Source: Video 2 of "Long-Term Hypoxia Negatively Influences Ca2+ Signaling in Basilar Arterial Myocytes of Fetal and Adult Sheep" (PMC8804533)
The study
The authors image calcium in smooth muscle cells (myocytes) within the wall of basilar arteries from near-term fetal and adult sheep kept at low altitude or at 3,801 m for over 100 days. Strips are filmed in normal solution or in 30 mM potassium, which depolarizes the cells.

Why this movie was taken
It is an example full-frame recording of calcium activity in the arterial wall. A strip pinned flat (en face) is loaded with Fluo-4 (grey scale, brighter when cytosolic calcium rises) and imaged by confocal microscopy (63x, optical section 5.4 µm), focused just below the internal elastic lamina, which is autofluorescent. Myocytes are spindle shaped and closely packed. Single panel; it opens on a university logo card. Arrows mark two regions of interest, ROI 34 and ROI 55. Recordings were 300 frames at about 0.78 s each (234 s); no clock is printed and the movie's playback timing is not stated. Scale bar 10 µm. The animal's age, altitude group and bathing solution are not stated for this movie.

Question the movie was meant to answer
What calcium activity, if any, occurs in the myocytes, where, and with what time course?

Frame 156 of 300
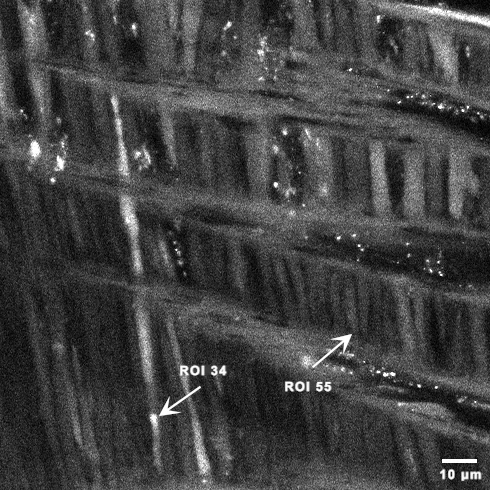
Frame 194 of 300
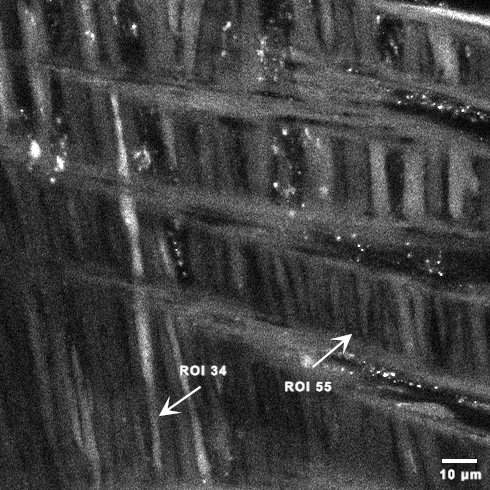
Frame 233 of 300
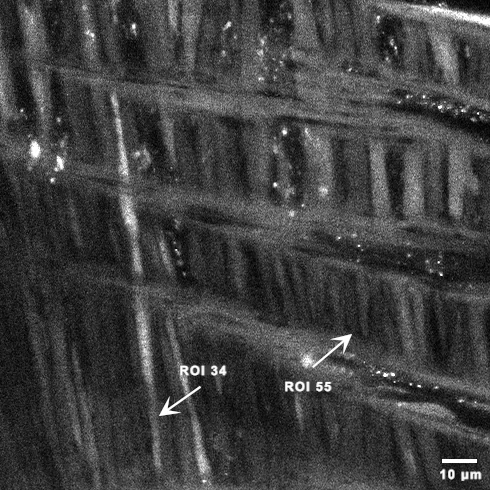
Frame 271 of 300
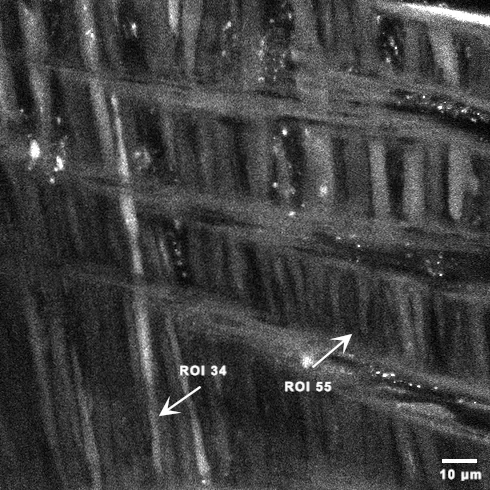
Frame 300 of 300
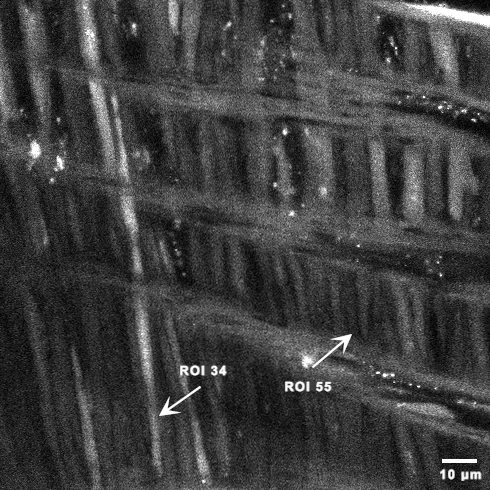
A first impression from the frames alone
A release site moves from sparse flashes to a burst, alternating between two spots. From the frame-by-frame notes: ROI 34 flashes were mostly 8-18 s apart, then occurred at 203, 209, 213, 217 and 223, about 2-3 s apart, with 209 and 213 at the second spot and slightly raised calcium between them. ROI 55 was quiet, so the change belongs to this cell. Inference: raised store load or cytosolic calcium sensitises neighbouring release clusters, and one site may be refractory while the other fires. A random cluster in a small sample is also possible.

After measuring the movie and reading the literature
Five quick calcium flashes, not two alternating spots
One artery muscle cell gave five calcium flashes in about 11 seconds, a run the paper already plots; only one of the five was clearly shifted along the cell, and whether the run was chance or a real change in firing cannot be settled from this record.

The tests that could settle this, fast line scans with ryanodine-receptor, IP3-receptor or pump blockers, do not exist for this cell. What follows is one run of flashes in one cell.

The run is there. Five flashes at ROI 34 fall at 67.9, 71.0, 73.3, 75.7 and 78.8 s, 2-3 s apart, after gaps of 8-18 s. The clock is sound: 12 of 12 compared flashes match peaks in the paper's own trace. There is no drift, and no field-wide flash.

The alternation is not supported. Only 1 of 5 flashes, at frame 213, is clearly shifted, by 3.5 SD relative to six arrow flashes, and it is a broad rise about 12 µm long that also lifts the arrow spot. Flash 209 is weak and equal at both spots; 217 and 223 are at the arrow. The two spots rise together, not in turn (r = 0.58 in the burst, 0.74 outside). At 0.78 s per frame, faster exchange would be missed.

Whether the run is more than chance is undecided. Random placement gives a run this tight in 9-13% of trials, and in 78% if weak flash 209 is dropped. The eye-read 234 s trace gives 12%. Against my first reading, requiring flashes to be at least two frames apart lowers the movie figure to 3-5%, and three frames to below 1%, though that last rule was fitted to the smallest gap seen. The run was also picked by eye. I put chance at about 50% and a real burst at about 40%.

The cause is untested. Resting calcium at the cell end is 10-13% higher between flashes while the field is unchanged. But it is not clearly raised between the first and second flash, and grows later, so it does not look like a trigger; accumulation from the flashes is possible but unproven. A fuller store is disfavoured because later flashes are smaller. I had read a link between flash size and waiting time as site recovery, but it is absent at ROI 55 and not significant outside the burst in the movie, so I no longer rely on it.

The run is plotted in Fig. 2Ab, and the paper warns that such events are at the edge of detection. Line-scan sparks in Fig. 10 are typically about 3-3.5 µm wide and 25 ms long, so these frames cannot separate single sparks. Isolated and summed release at the same site is described in rat retinal arterioles (PMC2638024). What remains is one displaced flash and one local baseline rise in one cell. Videos 1 and 3 do not test it.

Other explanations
1. A real short burst (about 40%). For: separation-corrected p of 0.03-0.05, local baseline rise, later runs in Fig. 2Ab. Against: p of 0.07-0.12 on the full trace, and dependence on flash 209.
2. Cytosolic calcium priming as its cause (a subset of rival 1, about 10% overall). For: raised baseline. Against: no clear rise before the second flash; it appears later in the run, so accumulation from the flashes fits as well. Isolated flashes leave little two to four frames later (-2 to +10 grey levels), so accumulation is not proven.
3. Higher store load (about 5%). For: would raise frequency. Against: burst flashes after the first are smaller.
4. Two sites alternating through refractoriness (about 3%). For: 213 is shifted by 3.5 SD. Against: 1 of 5 flashes, and the spots rise together. The 0.78 s frame cannot exclude faster exchange.
5. Artefact (about 2%). Against: no drift, no field-wide flash, repeats removed. A neighbouring cell brightens slowly by frame 223, unlike these flashes.

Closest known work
PMC8804533 (source, opened): the same trace; the run is plotted but not discussed in the passages read.
PMC2638024 (opened, keyword passages), rat retinal arterioles, the nearest: isolated release and summation into longer events occur at different times at the same site, and spark activity often rises before wider calcium events. Differs: faster imaging, many cells, drugs. What is left as new here is only one flash displaced about 5 µm and one local baseline rise, n = 1 cell.
PMC3170618 (opened, keyword passages), gerbil spiral modiolar artery: repeat spark sites at 2.6 Hz, too fast for this movie to resolve.
PMC11573761 (opened, keyword passages), fetal sheep cerebral artery: spark frequency; no match found on bursts.
PMC10205181 (not opened, abstract opening only), cardiac: repeated and triggered saltatory activation at recurring spark sites.

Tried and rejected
Alternation: not supported by flash profiles or by cross-correlation of the two spots.
Random firing: neither rejected nor confirmed; the result turns on flash 209 and the minimum separation.
Flash size rising with the preceding interval, as a sign of site recovery: dropped as support. It appears in the movie (Spearman 0.60, n = 12) and figure readings (0.46, n = 24; 0.54 without the burst), but outside the burst in the movie it is 0.31, p = 0.46, n = 8, and at ROI 55 0.19, p = 0.49. Size also falls with time.
Whole-field flash survey: found ROI 34 and ROI 55, but captions and bright granules contaminated it.
Could not be run: drugs, fast line scans, longer records, other animals.

